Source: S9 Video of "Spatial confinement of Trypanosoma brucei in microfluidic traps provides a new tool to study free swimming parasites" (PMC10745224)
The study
The authors make PDMS-on-glass chips holding arrays of small traps of different shapes, load cultured procyclic (insect-stage) T. brucei, and film how the parasites, which swim with a single flagellum, behave in and around the traps without being immobilised. Parental cells (line 2913) are compared with a motility mutant (PFR2 RNAi).

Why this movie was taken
It belongs to the part on how several parasites behave in and around one trap. Single bright-field panel, no fluorescent marker. The large outlined V is the trap structure; the space between its two arms is the inside of the trap, ending at the corner. It is probably the long-arm design (arms 78 µm, 44° opening, 6 µm high) with parental cells, but the caption states neither. Procyclic cells are about 20-25 µm long. 22 frames; the printed clock runs from 00:00:00 to 00:07:00, its units unlabelled (if h:min:s, 7 min, about 20 s per frame). No scale bar.

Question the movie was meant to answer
Where are the parasites relative to the V-shaped trap, and how do their positions and movements change over time?

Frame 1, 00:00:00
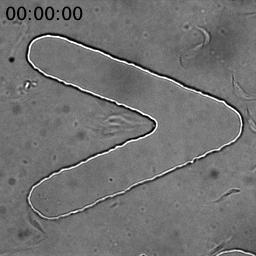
These are procyclic Trypanosoma brucei, the tsetse-midgut form, each driven by one flagellum attached along most of its elongated body. From other work, the axoneme and its paraflagellar rod usually beat in waves from tip to base, pulling the cell forward with the flagellar tip leading. Occasional base-to-tip beats reorient it, and the body twists with the beat. Nothing holds the cells here. The PDMS V is only an obstacle, so the experiment asks whether a persistent forward swimmer is guided along the converging walls into the corner, and whether it can turn or back out.

At the start, parasites occupy both sides of the wall. Inside the V, a small group, probably two or more cells, already lies in the narrow end, their overlapping bodies pointing lengthwise into the corner, as expected if they swam in and keep pushing against it. Their number and polarity cannot be resolved, and blur may reflect beating or a position out of focus. Outside, strongly curved cells lie beyond the upper arm, others sit near the outer apex, and one touches the lower arm's tip. Their bent bodies fit flexible, flagellum-driven cells, but a single frame cannot show who is swimming or trapped.

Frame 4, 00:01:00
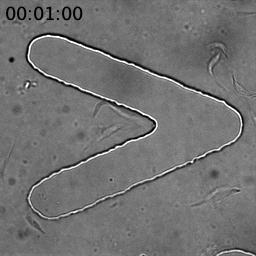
The parasites in the corner stay there while still moving: bodies occupy the narrow end throughout, but their arrangement keeps changing. The initially bunched cells fan apart, and now one lies along the upper inner wall with its outer end bent sharply away, while at least one other slants toward the lower wall. Probably flagellar thrust keeps the leading ends wedged against the converging PDMS while beating swings the free ends. This supports pushing over passive settling, although polarity is still unresolved.

A free swimmer meanwhile passes the open mouth, advancing about one body length per frame from beside the upper arm's tip toward the lower arm's, without turning in. Meeting the opening is therefore not enough for capture. Below the lower arm, another slender cell arrives from the outer-apex side and now lies across a resident parasite whose upper end has not moved.

Beyond the upper arm, a long body, perhaps two cells, bends from a zigzag to a C to an S while drifting only a fraction of its length. A slender cell nearer the outer apex keeps its place and nearly its pose, and the parasite at the lower arm's tip barely moves. Both may be adhered, so staying put need not reflect trap geometry.

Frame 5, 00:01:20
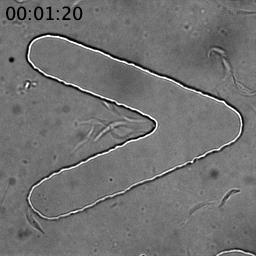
The parasites in the corner are still being held there while they actively rearrange. The cell that lay along the upper wall no longer has that pose, and several bodies now cross and splay their outer ends toward the mouth. At least three outer ends can be told apart, so the group probably holds three or more cells. A newcomer or a cell moving into focus could explain the fuller look. Thin, tapering strands converge on the apex while some thicker portions lie farther out. This tentatively favours flagellum-first wedging, since the anterior end is the slender one.

Below the lower arm, the two bodies that crossed 20 s ago have come apart. The visitor that had arrived from the outer-apex side has carried on past the resident, while the resident keeps its upper end where it was. This is a swimmer passing an attached cell, not daughters separating. The parasite at the lower arm's tip keeps its place, and a fine extension along the wall is possibly its flagellum, still moving on an adhered cell.

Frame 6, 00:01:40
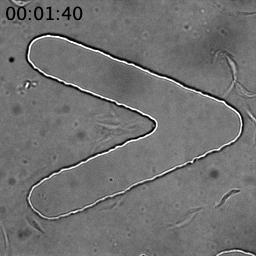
The wedged parasites still fill the corner and keep rearranging, but one may have left. Their fan of crossing bodies has thinned, and the long outer body that reached toward the lower wall 20 s ago is gone. A faint slender streak now lies far out along the lower inner wall, close to that arm's tip. It could be that cell following the wall out, or an outsider passing through; one frame cannot decide. The remaining bodies are fainter, so some of the thinning may be a shift in depth.

Beyond the upper arm, the long drifting body has come up against the slender cell that has kept its place there, and their overlap reads as a Y. The long body narrows to this meeting point, and a thin strand beyond it runs to the wall. The crossing needs no shared division, since the two were apart before.

Below the lower arm, the passing swimmer has moved farther on while the resident has barely shifted, the contrast expected of a free cell and an attached one. The parasite at the lower arm's tip remains in place, still consistent with adhesion.

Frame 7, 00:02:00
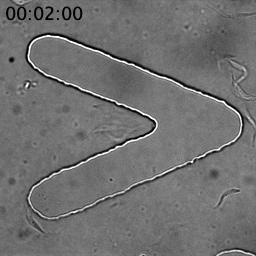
The contrast between free and retained parasites sharpens over these 20 s. Below the lower arm, the passing swimmer is gone, having travelled out of view or out of focus. The resident it crossed flexes from a shallow wave into an arc while its ends stay nearly in place: its flagellum probably still beats, but without net travel.

In the corner, slender bodies still converge on the apex in a new arrangement: the strand near the lower wall is lost, and one body bows toward that wall. No exit is visible in this interval, so motile cells are still being retained, though overlap prevents a count. The streak along the lower inner wall has also gone.

Beyond the upper arm, the long body has folded sharply and shifted toward the outer apex, and the strand toward the wall has swung away. It still touches the slender cell there, which keeps its own position. A mobile body working its way over an attached one explains this without linking them, although brief entanglement is possible. The cell at the lower arm's tip still holds its place.

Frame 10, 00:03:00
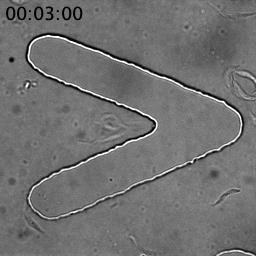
The corner keeps holding its parasites for another minute, although they never stop moving. Their outer ends splay toward both walls, then one sweeps across to the lower wall. Now thin strands run from the apex to a looped, thicker region, with one slender end trailing toward the mouth. This further supports flagellum-first wedging, with thrust pinning the anterior ends while the bodies flex; no cell is seen leaving.

Beyond the upper arm, the long mobile body unfolds into an arc over the attached slender cell and then closes a loop with it: the loop's wall side is the attached cell, still in its old position. The mobile body is delayed there, so a neighbour on the surface can slow a swimmer without any concave wall. The slender cell beside the outer apex stays in place at first and then fades; leaving and tilting out of focus cannot be told apart.

Below the lower arm, one end of the flexing parasite stays fixed while the other swings and briefly shortens, probably by tilting. Local attachment is therefore likelier than weak swimming alone. A slender cell nearby changes position and bend, but its identity is uncertain. The cell at the arm's tip stays put.

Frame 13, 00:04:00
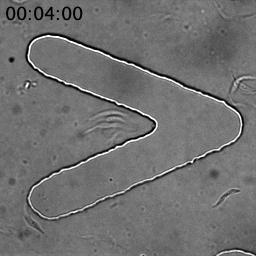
The parasites in the corner remain retained through another minute of active bending. Their looped bodies shift toward the lower wall, spread into a blurred fan, and then bow together toward the upper wall as stacked, nearly parallel arcs. Crowding probably makes neighbouring bodies press on one another and bend alike, though some lines may be diffraction edges, so the arcs are not a cell count. The strands near the apex are now faint, leaving polarity unproven. No departure is visible.

Beyond the upper arm, the mobile body stays looped over the attached slender cell and hardly advances, then a slender extension emerges and curves to the wall beside the outer apex. It could be a flagellum or thin anterior end probing the PDMS.

Below the lower arm, the previously flexing cell holds almost the same shape in every frame, which strengthens local attachment; frames 20 s apart cannot show whether it beat in between. A nearby slender cell shifts, reorients and fades, probably by leaving focus. The body at the arm's tip stays fixed, its fine extension still along the wall.

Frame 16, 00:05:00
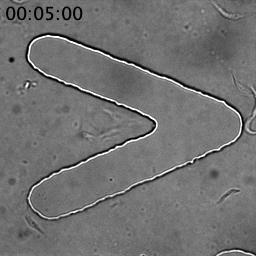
The corner still retains its parasites while they keep beating. The bowed bodies spread toward both walls, then bend at their outer ends, and finally lie as faint, separate segments with strands again converging on the apex; one bent body now reaches well out from the group toward the mouth. The strands modestly restore support for flagellum-first wedging. No exit is visible in this interval, and the fading probably reflects depth.

Outside, the long mobile body pulls past the attached slender cell, slides around the convex apex and ends in a hairpin against it. The slender cell is left behind with its end nearly where it was. The two were therefore in passing contact rather than joined, and the convex wall steers the mover without holding it. A different slender cell appears briefly above the upper arm and is gone 20 s later, as expected of a free swimmer.

Below the lower arm, the attached cell mostly fades and then returns shortened, with its upper end in place. Its free end probably tilts out of focus as it bends. The cell at the arm's tip stays put.

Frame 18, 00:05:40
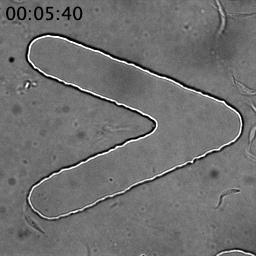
A parasite probably leaves the V in these 40 s. The bent body that reached out of the corner group is gone, and a faint slender streak lies along the upper inner wall, about halfway to the mouth. One frame later a similar streak sits off that arm's tip, about one body length farther out. This is the spacing of a cell following the wall outward, although an outsider that dipped in between frames is not excluded. The group left behind draws into a short, nearly parallel stack, then only faint strands remain, running lengthwise to the apex. Some of that fading is probably tilt or depth, so the number still held is unknown.

Beyond the upper arm, the attached slender cell stands alone again, curved, with its slender end in place, now that the mobile body has moved off. A new, thick parasite appears farther out. Beside the outer apex, the mobile body's hairpin shifts and opens into a loop trailing a slender strand, sliding onward toward the lower arm.

Below the lower arm, the attached cell kinks about its fixed upper end, confirming that it still bends actively. At the arm's tip, the fixed parasite's fine extension shows farther along the wall, consistent with a moving flagellum.

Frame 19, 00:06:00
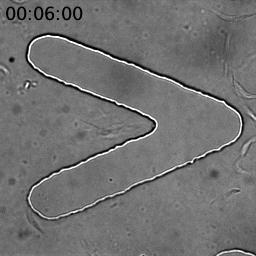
The corner still holds several parasites. Slender bodies again fan out from the narrow end, so much of the near-disappearance at 05:40 was tilting or a shift in depth. That does not undo the probable departure of one cell along the upper wall. One thin strand of the group reaches well toward the mouth; it could be another cell backing out or a stretched-out flagellum. A bent cell newly appears outside the mouth, off the upper arm's tip, where the departing streak was heading. It may be the same cell, turned into sharper focus.

Beyond the upper arm, the attached cell keeps its slender end in place as its body bends into a deeper curve. The thick cell farther out has left its previous pose, and a faint, straight one now points at the attached cell, probably the same swimmer approaching at another depth. The looped body that came around the outer apex opens into a wider C and has slid onto the lower arm's side. Its passage uncovers a slender cell beside the apex, where one lay earlier, so that spot probably holds a second attached parasite.

Below the lower arm, the attached cell's upper end stays sharp while its free end fades again, repeating the tilt about a fixed point. The cell at the arm's tip is fainter but unmoved.

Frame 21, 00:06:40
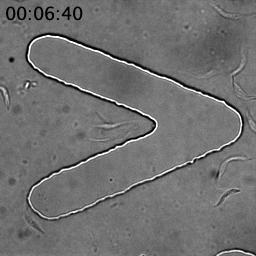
The corner still retains several motile parasites. Their converging bodies regroup into a bundle, then separate: one now points at the apex with its thick part outward and a thin strand inward, another lies near the lower wall, and a short end tilts toward the upper wall. This again favours flagellum-first wedging, and no exit is visible.

Beyond the upper arm, the approaching swimmer reaches the attached cell's fixed slender end, first lying nearly straight, then bent. A strand toward the wall appears at the contact, and later a faint curved one lies along the wall; it may belong to the newcomer or to a second cell. Since the newcomer came in from farther out, this is contact with an attached cell and not late division of one.

The mobile body that rounded the outer apex straightens, then arches farther along the lower arm, so the convex side does not hold it, while the slender cell beside the apex stays behind. Off the mouth, the bent cell moves along the opening by only a fraction of a body length per frame without entering. The attached cell below returns to full view, supporting tilting about its fixed end.

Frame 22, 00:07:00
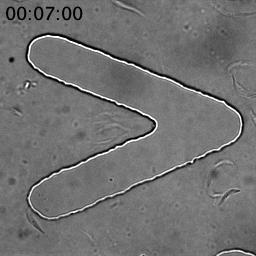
The corner still holds its parasites at the end of the movie, and they are still active. The distinct bundle of 20 s ago has spread into several faint, curved bodies between the two walls, some converging inward. No exit is visible in this last step, but the faintness, probably from depth or tilt, prevents a final count or firm polarity.

Beyond the upper arm, the attached cell barely shifts while the newcomer swings from pointing outward to arching away near the same contact, as a free cell turning beside a fixed one would. The mobile body that rounded the apex now curls below the lower arm into a wider C and reaches the attached cell there, although its faint middle could hide two cells. That attached cell keeps its upper end fixed.

Off the mouth, the bent cell is reduced to a short segment nearer the opening, so it has tilted or turned. A slender cell newly appears beyond the upper arm. Overall, free cells turn over and brush past while a group persists in the corner, which favours geometric retention; the probable departure along the upper wall shows that it is not absolute, and the fixed outside cells show that adhesion can mimic it.

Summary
Procyclic trypanosomes are self-propelled by a flagellum attached along the body, usually pulling the flagellar tip forward with tip-to-base waves (PMC9536576). A persistent swimmer that enters a narrowing space can keep pushing into it, and escape probably requires turning or backing out. Here parasites already occupy the inner corner at 00:00:00, and a group remains there to 00:07:00. They stay active: the cells fan apart by 01:00-01:20, bow together at 04:00, nearly fade at 05:40, and fan out again at 06:00. Thin strands converging on the apex modestly favour flagellum-first wedging, although a companion movie's caption reports trapped cells with either end leading.

Retention is not absolute. Between 05:00 and 05:40 one cell probably leaves along the upper inner wall, and a streak along the lower inner wall at 01:40 is a weaker candidate.

Outside, swimmers pass without being caught. One crosses the mouth from 00:00 to about 01:40, another crosses a fixed cell below the lower arm (00:20-01:40), and a long body travels from beyond the upper arm, around the convex apex, to the lower arm (00:00-07:00). Other cells keep their place without a concave trap: one below the lower arm, one at that arm's tip, one between the upper arm and the outer apex, and probably one beside the apex. Surface attachment therefore probably adds a second kind of retention, independent of the V's corner.

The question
Parasites lie both inside and outside the V. Inside, a group, probably three or more cells at 01:20, is present in all 22 frames while bending and rearranging. Outside, positions divide into two kinds. Attached cells keep one end fixed to within about a micrometre, while mobile cells advance in steps that can be followed: about one body length per frame for the cell crossing the mouth, about a quarter for the long body rounding the apex. The convex side delays that body only while it overlaps an attached cell (02:20-04:00), then lets it go. No inward path to the corner is resolved, one outward path is probable, and overlap and fading hide any further exchange. The movie supports geometric retention of the group without proving it for individuals.

Speeds depend on the clock's unit. Read as h:min:s and scaled to 78 µm arms, the mouth swimmer progresses at only about 0.7-1.1 µm/s and the long body at about 0.2-0.35 µm/s. The published net speed of procyclic cells is about 4.6 µm/s over 10 s (PMC9536576), and a companion movie with a 1 s clock shows about 2-8 µm/s along an arm. Either these cells progress poorly or the true interval is shorter than 20 s.

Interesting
1. Active cells anchored at one end. The cell below the lower arm keeps one end fixed from 00:00 to 07:00 while the other swings and tilts. The slender cell near the outer apex holds its end at 00:00, 05:20 and 07:00 although two mobile bodies touch it in between. Anchoring is likely for both. Flagellar and posterior markers, coated glass and gentle flow would test which end adheres.

2. Leaving along the wall. The probable departure (05:00-05:40) follows the upper inner wall, and a companion movie shows a cell leaving the corner by the same route. Confidence is moderate, since a passing cell could have dipped in between frames. Faster imaging with a marked flagellar tip would show whether cells turn round or back out, and PFR2 RNAi whether escape needs full motility.

3. A long travelling body. The body that rounds the apex looks longer than one cell, with a thin junction at 00:20-01:00. It could be two cells swimming together or a late division pair, which in procyclic cells stays joined by a cytoplasmic bridge (PMC4159584). The Y at 01:40 is not evidence for division, because one of its branches is the attached cell. The stacked arcs at 04:00 are likewise ambiguous, since diffraction can duplicate edges. DNA, kinetoplast and membrane labels with faster tracking would distinguish these.

